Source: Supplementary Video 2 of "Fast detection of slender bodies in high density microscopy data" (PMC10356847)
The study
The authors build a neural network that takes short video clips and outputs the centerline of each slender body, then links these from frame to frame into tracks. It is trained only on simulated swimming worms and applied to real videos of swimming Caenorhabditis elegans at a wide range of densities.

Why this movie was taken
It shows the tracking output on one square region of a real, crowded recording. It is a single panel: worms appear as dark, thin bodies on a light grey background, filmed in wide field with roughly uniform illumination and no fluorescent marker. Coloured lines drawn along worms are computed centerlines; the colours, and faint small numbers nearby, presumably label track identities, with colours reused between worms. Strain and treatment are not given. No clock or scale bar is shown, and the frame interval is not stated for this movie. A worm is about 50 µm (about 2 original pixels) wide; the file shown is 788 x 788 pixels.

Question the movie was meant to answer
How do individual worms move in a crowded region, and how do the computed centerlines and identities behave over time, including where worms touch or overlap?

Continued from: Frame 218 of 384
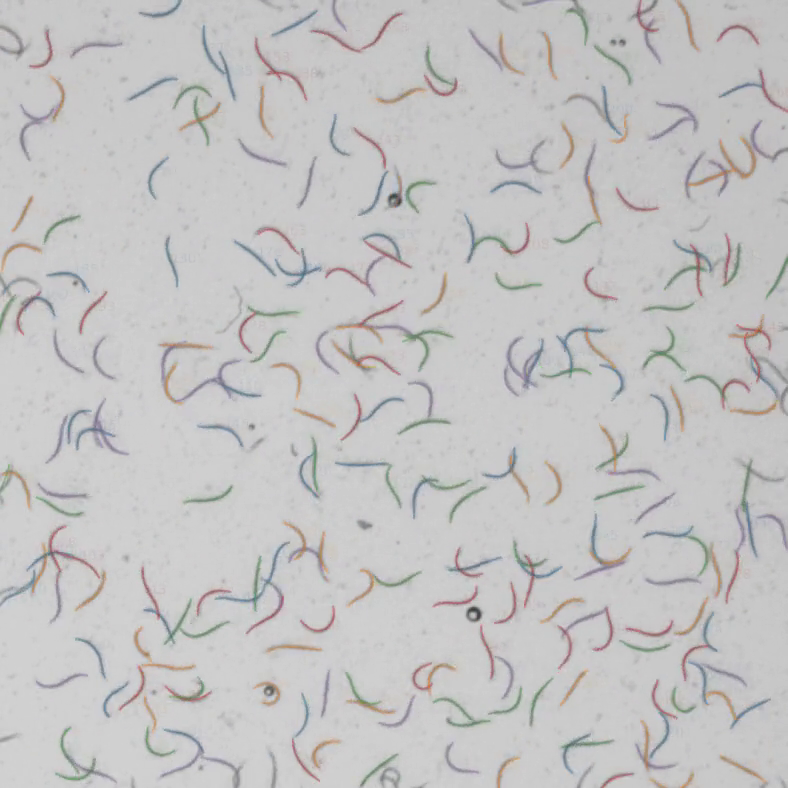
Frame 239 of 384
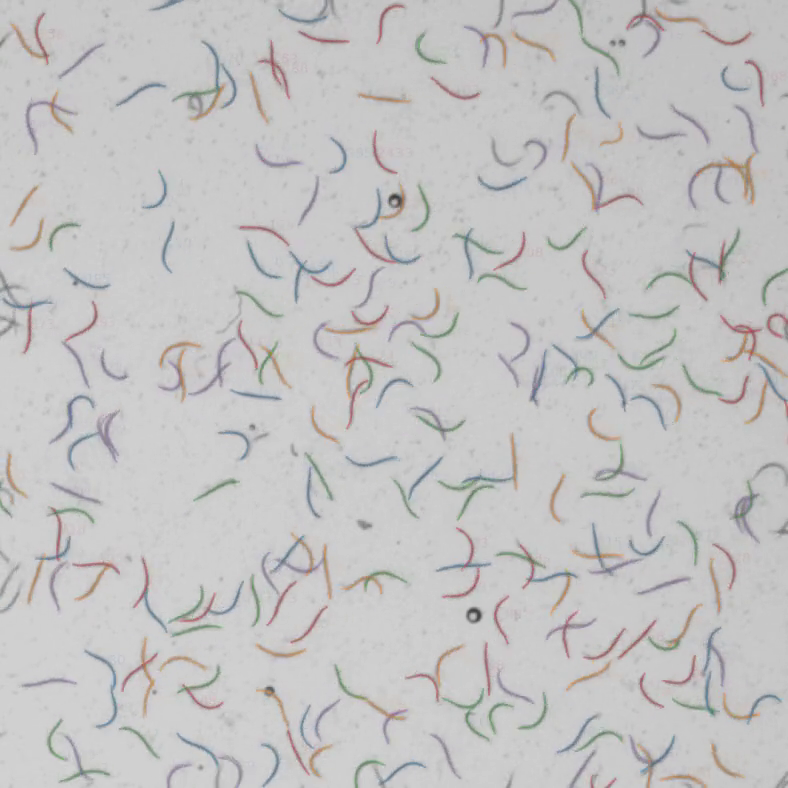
The worms keep beating as they move slowly, and neighbours here show how far single cycles can vary. Above the dense knot, one is a U at 219, 228 and 236 and an arch at 223, 231 to 232 and 240, an even 8 to 9 frames per cycle. The worm to its lower right curls to one side at 219 and next at 232 to 233, about 13 frames, after lying almost straight around 229 to 230. Probably each animal's motor circuit sets its own rate, and a hesitant stroke can lengthen a cycle.

Just below the upper bead, two worms nest as arches at 225, form a brief loop at 229, then slide apart by 239 with both centerlines intact. The worm that wrapped around the lower-left bead has straightened and lies mostly below it with one end still at the bead; its body has kept advancing at an ordinary swimming pace, so it is probably passing rather than stuck. A worm also stays across the upper bead while bending. At the right edge, overlapped bodies draw into a compact tangle and centerlines there become sparse.

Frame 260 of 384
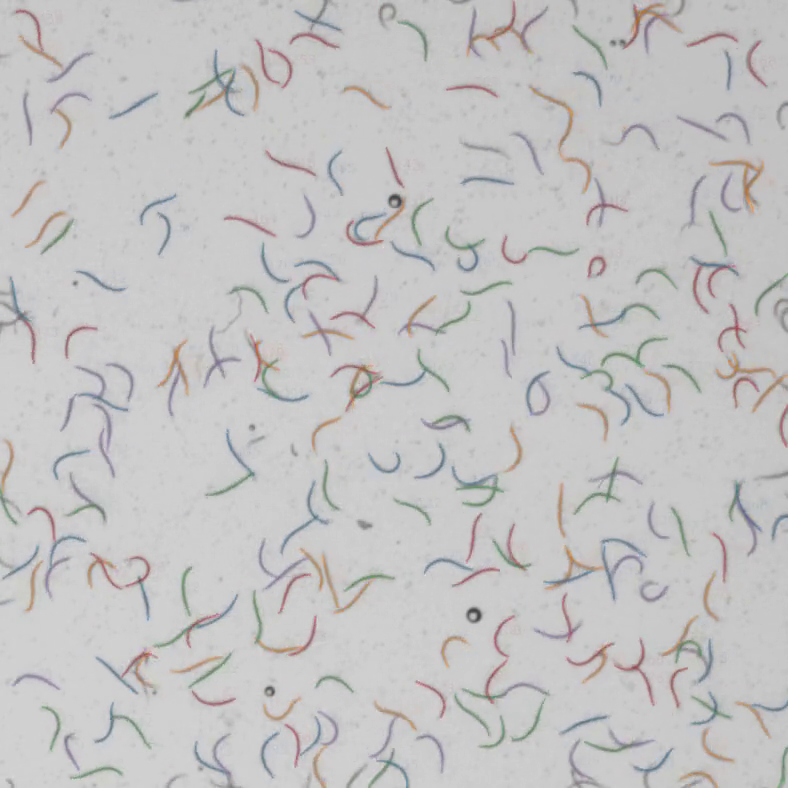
At least two worms now coil more deeply and for longer than a normal stroke, and one has clearly changed orientation. Left of centre, an isolated worm curls from an arc into a C by 244 and a closed ring from about 247 to 255, then opens at 256 to 257 with its body axis turned by nearly a right angle. About twelve frames of coiling is more than twice a half-stroke, so this is probably a reorienting turn in which one muscle side stayed active; it has not yet travelled far enough to show its new path. To the upper right, another worm hooks by 247 and stays ringed from about 250 through 260. Their centerlines persist while the bodies touch themselves, although at times a line covers only part of the ring, and neighbours keep beating, which argues against a shared trigger.

The worm at the lower-left bead now lies almost clear below it, as expected if it was swimming past. The right-edge tangle loosens into more separable bodies with centerlines, while the knot left of centre stays overlapped.

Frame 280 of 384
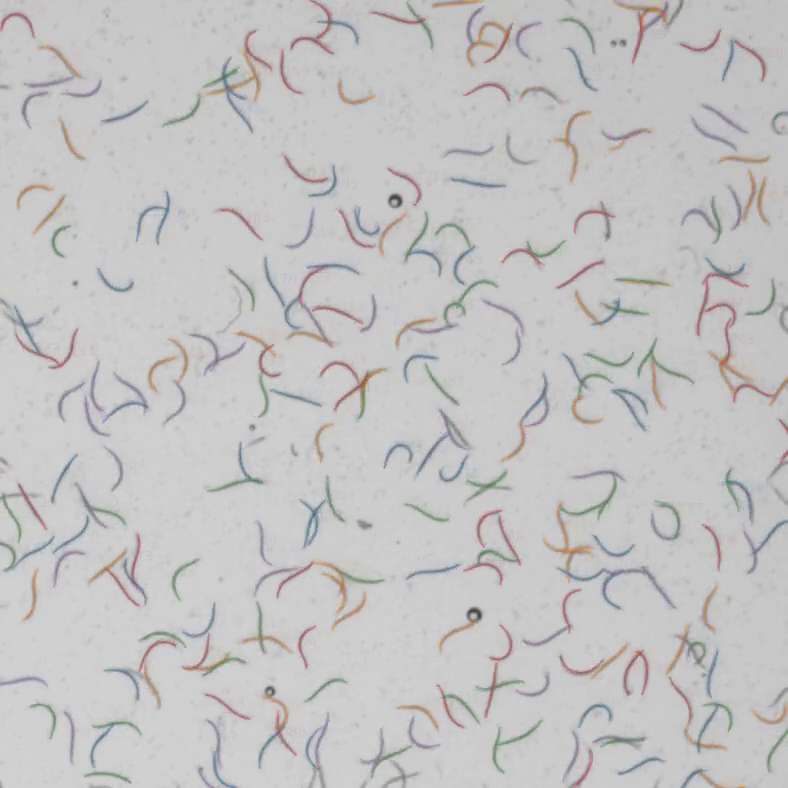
The two coils of the last interval prove to be reorientations. The worm still ringed at 260 opens by 263 with its axis roughly 80° from the line it had been swimming along, and it then creeps off along the new one. The worm left of centre likewise travels along its new axis, its heading changed by about 60°. Prolonged one-sided muscle drive probably swung each body round, much as coiled turns do on agar (PMC5030097).

Another worm now breaks its rhythm with a coil but keeps its line: an isolated animal right of centre goes from a shallow arc at 260 to a hook at 263, tightens into a nearly closed ring by 270 to 273, and opens within four frames to a gentle S. It ends near where it started with a similar axis, so not every coil reorients.

To its upper right, two worms stay paired through repeated shapes: enclosing a loop at 260, pressed together at 263, bowed apart at 270 to 273, then narrow again at 277. Contact or similar rates could explain this persistence. Two tip-to-tip worms nearby form one apparent long arc by 280. In the knot left of centre, a centerline gap at 267 is filled by 270, again while bodies overlap.

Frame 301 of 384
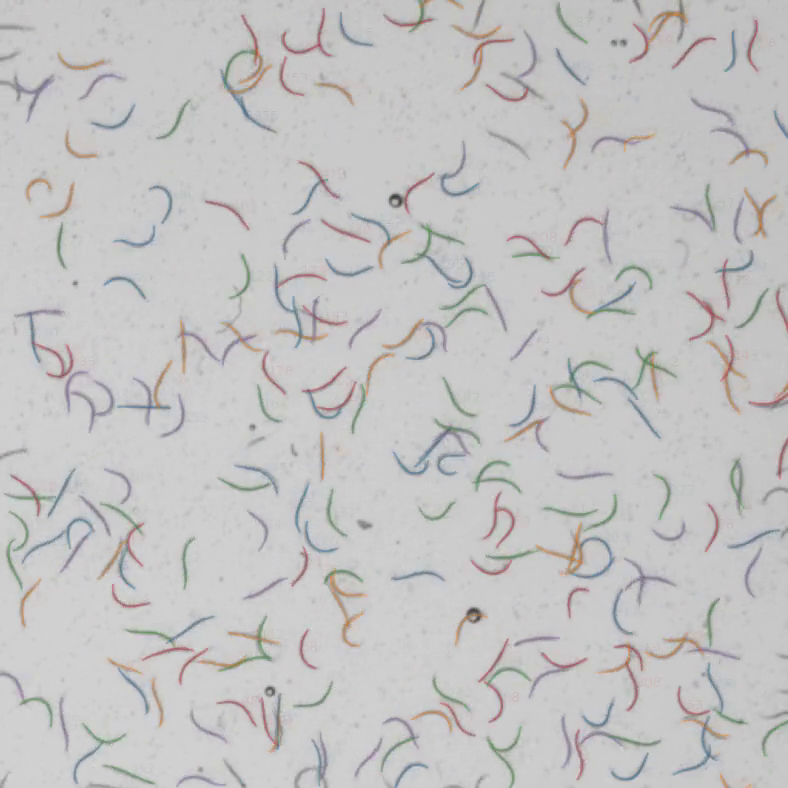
The worms keep alternating their bends while small displacements build some contacts and undo others. Near the centre, separate swimmers gather: a hook, a straighter body and a U at 280 lie beside an overlapped pair, touch it by 283 to 291, and by 301 form one compact knot. Slow swimming into stroke reach probably suffices, though flow or adhesion could contribute. Some bodies there are only partly traced, so I cannot confirm identities.

Above it, worms meet end to end in one apparent long wave at 291 to 294, then bend independently and break the chain by 297 to 301, with centerlines still assigned to the separate bodies. The long arc seen at 280 was likewise two worms; they separate at 283 and have drifted apart by 301.

A lone worm below the knot is a U at 283, 291 and 301 and arches at 287 and 297, about 8 to 10 frames per cycle, within the earlier range. A worm that came up to the lower bead from beneath now overlaps it with one end, still advancing at an ordinary swimming pace, so contact alone explains its place there.

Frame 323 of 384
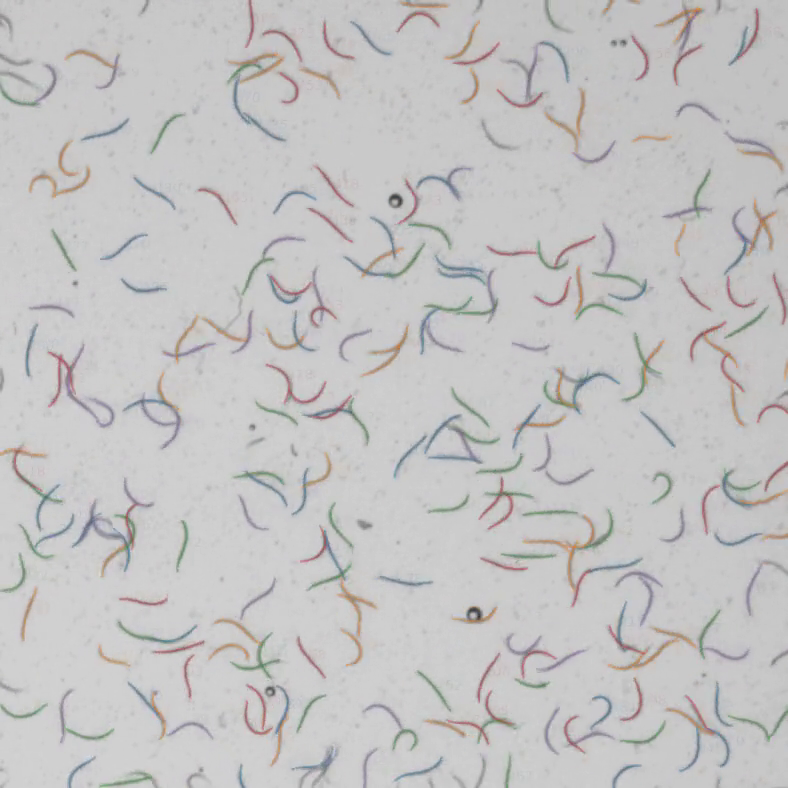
The knot that gathered near the centre is now loosening, so its members were not firmly entangled. It shuffles from 305 to 316, spreads around an open gap by 319, and by 323 forms a loose triangle with a worm separated on its left. Continued strokes probably pushed the bodies apart, though identities through the overlap remain uncertain.

To its upper left, two worms meeting end to end at 301 to 305 slide into side-by-side overlap by 312 and remain partly overlapped at 323, so tip contact can lead to overlap as well as separation.

An isolated worm above and to the right of the knot curls from nearly straight at 301 to an almost closed ring from 307 to 311, then is straight again by 315 with its axis turned by about 45°. It then bends only weakly. About eight frames of coiling and a lasting change of axis make this a reorienting turn rather than one deep stroke, probably through prolonged drive to one muscle side.

The lone worm below the knot is a U at 300, 308, 317 and 324 and an arch between, about 8 frames per cycle. The worm at the lower bead slides beneath and around it as it beats, its body advancing past the bead.

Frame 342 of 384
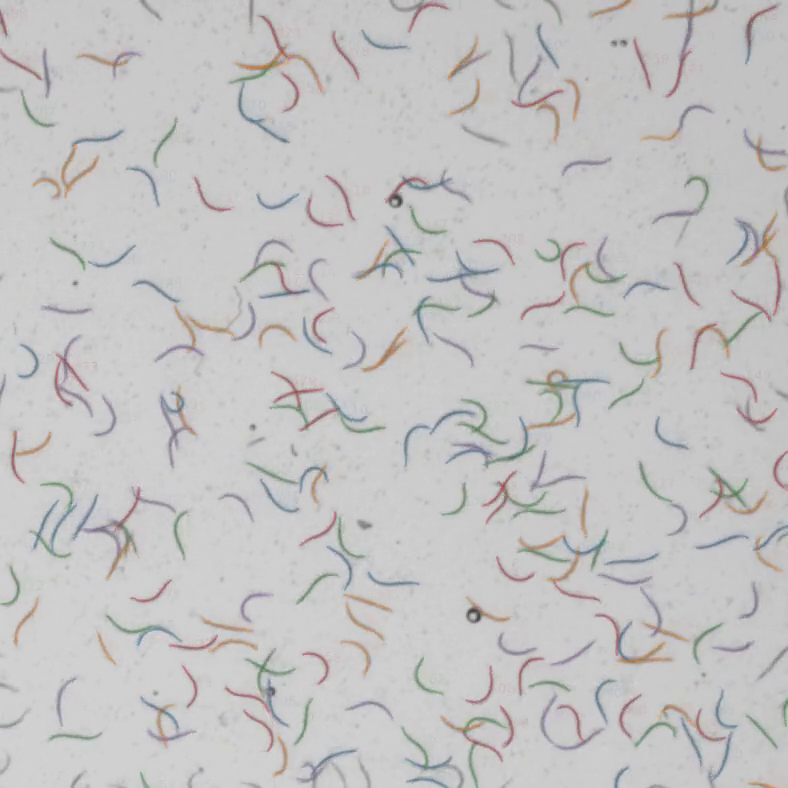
The worms keep alternating bends, and the central knot is slower to break up than I suggested. It opens into arcs at 329 to 333, encloses a ring by 339 and is bunched again at 342. Its looser shapes therefore probably come from members beating while overlapped, not from steady separation. The knot to its upper right also opens a large ring at 336 and closes again, with identities still uncertain.

Two crossing worms above and left of the central knot swing into near-parallel overlap by 329 and stay so through 342, perhaps kept together by contact or drag between close bodies, or by similar rates.

Above the central knot, a worm between touching neighbours curls into a tight ring from about 328 to 334 and opens by 336 to 338, ending slanted where it had been nearly upright. The coil lasts about a full beat, longer than a half-stroke; prolonged one-sided drive is probable, and contact could contribute.

A lone worm left of the parallel pair bows one way at 323 to 326 and 336, and oppositely at 329 to 333 and 342, about 10 frames per cycle. The worm at the lower bead curves over it at 329 and 339 but has now mostly passed to its far side, so the bead is an obstacle it slides across rather than an anchor.

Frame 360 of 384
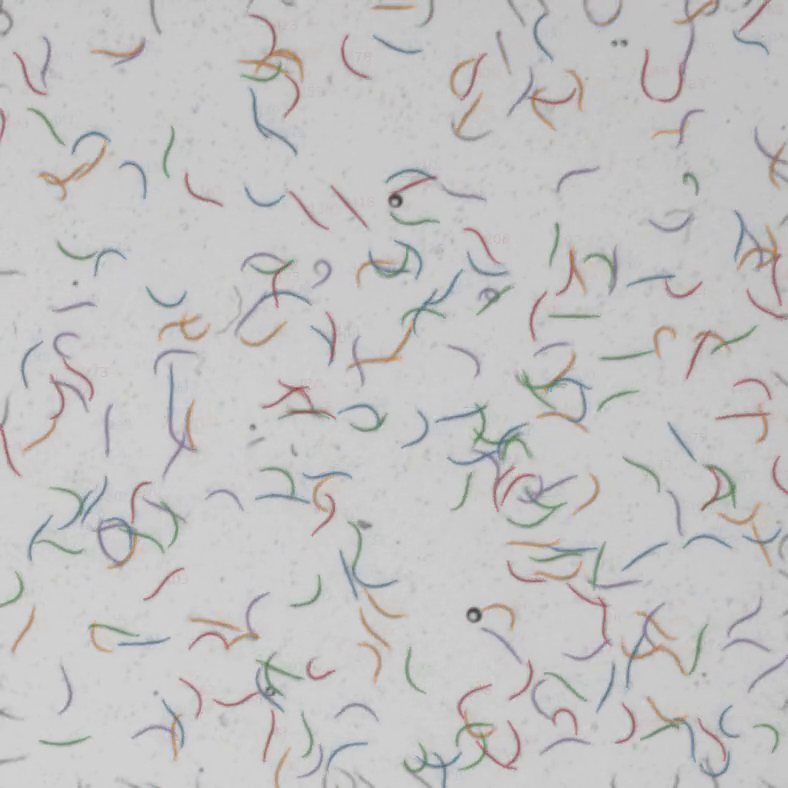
The worms keep beating, and contacts now link neighbouring groups. The central knot compacts by 360 while a worm at its left, end to end with a neighbour at 345, swings free by 351. Members on its lower side meet another pair beneath by about 354. Stroke overlap plus slow swimming probably explains both exchanges, but identities inside the knot remain unclear.

The near-parallel pair stays overlapped and flexes together, even as other bodies touch both ends around 354. This longer persistence strengthens the case for contact or drag coupling, though similar rates remain possible. Left of the knot, another pair goes from nearly parallel at 357 to bowed around each other at 360.

Above the knot, the worm that was ringed around 330 coils again beside a straighter neighbour, from about 348 to 360, much longer than an ordinary half-stroke. Repeated coiling by one animal probably reflects prolonged one-sided muscle drive; the touching neighbour could contribute. A lone worm beneath it arches at 344, 352 to 353 and 360 to 361, with a U at 348 and 356 to 357, about 8 frames per cycle. The worm that crossed the lower bead is now on its far side, only its trailing end at the bead.

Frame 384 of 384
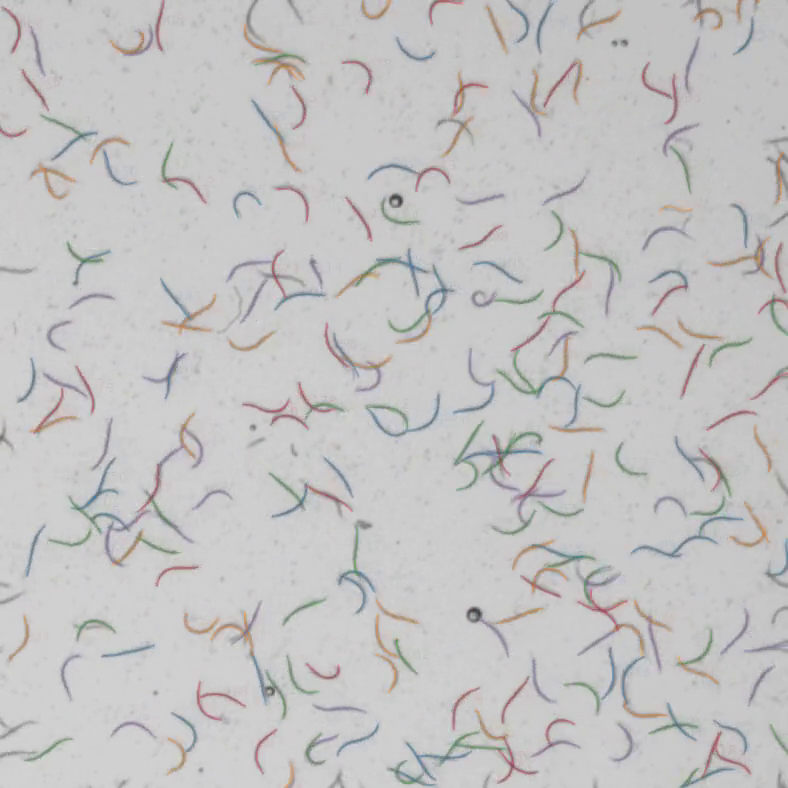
The worms end the movie as they began, beating and creeping forward while contacts form and dissolve. Left of the central knot, a pair repeatedly bows into a loop, crosses or presses together, then encloses a loop again at 384. Staying together through several strokes fits contact or drag coupling, though similar rates remain possible.

The worm ringed above the knot opens by 364, then curls again at 380 to 384, when its ring carries little visible centerline. Its coils are therefore temporary and recur in the same animal beside a touching neighbour; repeated one-sided muscle drive is probable, with no proven new heading.

The knot compacts and spreads, reaching a loose star at 384 without separating fully, so strokes rearrange its members but do not free them all. Farther left, two bodies form a ring at 380 and lie almost superimposed by 384, where separate identities are hard to confirm.

The worm that slid past the lower bead comes clear of it by 366 and only brushes it again around 374, while a second worm now touches the bead from below, so the bead sees successive visitors. Overall, alternating bends persist with differing rates, and identities inside dense overlaps stay uncertain.

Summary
The worms swim by alternating dorsal and ventral muscle contraction, which, from other work, motor neurons and stretch feedback organise into travelling bends. Here bends switch sides throughout. Isolated worms typically take about 9 frames per beat, most between 8 and 10, and animals differ reliably (an even 8 to 9 at 219–240, 9 to 10 at 95–105). About a fifth of single cycles last 12 frames or more, because one bend is held or a reversal stalls (69–82, 180–193).

Each beat gains only about a tenth of a body length, but headings persist, so a free worm covers about three quarters of a body length in 72 frames. This slow swimming redistributes the population: the upper-right crowd of frame 1 thins by almost a third by 199 and over 40% by the end, while the centre fills (280–301). The beads shift by little more than a tenth of a body length and isolated worms show almost no common drift, so bulk flow is unlikely to explain it.

Some worms coil deeply and reopen. Several leave on a new line: headings or axes change by about 45–120° at 121–133, 244–263 and 303–315, against a typical 15° in ordinary swimming. One coil keeps its line (263–277), and one worm coils repeatedly beside a touching neighbour (328–384). Contacts range from brief tip touches to knots that rearrange for tens of frames, as at 301–384.

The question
The movie answers this largely for isolated worms: they beat with large alternating bends, at differing phases and rates, and progress slowly along persistent paths. The leading end can be inferred from travel, but anatomy does not show the head, and speed in real time is unknown without a frame rate.

Centerlines follow free swimmers and simple contacts well. Worms that cross or meet end to end keep separate lines as they part (1–28, 225–239, 291–301). Line colour almost never changes along unobstructed stretches, and tracks 123 and 115 keep their labels through tight hooks and many beats. On self-touching coils the lines persist but can cover only part of the ring (250–257).

In dense overlaps, lines vanish, return or rearrange (86, 120–125, 177–180, 190–199, 267–270). Identity there cannot be checked by eye, so swaps remain possible.

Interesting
1. Some close pairs flex together for many frames. One pair bows into the same loop at about 10-frame spacing from 196 to 237, and another stays overlapped from 319 to 358. This could reflect gait coupling through contact or fluid drag, as reported elsewhere, or merely similar rates. My confidence is moderate for the matching and low for the cause. Measuring phase difference against distance at full frame rate, with time-shuffled pairs as controls, would test it.

2. Deep coils held beyond a half-stroke while neighbours keep beating mostly end in a new heading, like the omega and delta turns of crawling worms (PMC5030097). I am confident of the turns, but prolonged one-sided muscle drive is inferred, and the examples are few. Scoring heading change for every coil, and imaging calcium in muscle and motor neurons, would test it.

3. Worms at the lower bead looked attached but are successive visitors swimming past. One slides by at 144–204, the bead is then free until about 270, and the next crosses it at 270–366, moving more than a body length at close to normal speed. A worm passes the lower-left bead likewise (205–262). A weak pull or touch-evoked lingering is not excluded. Dwell times at beads versus random points, including in touch-insensitive mutants, would test that.

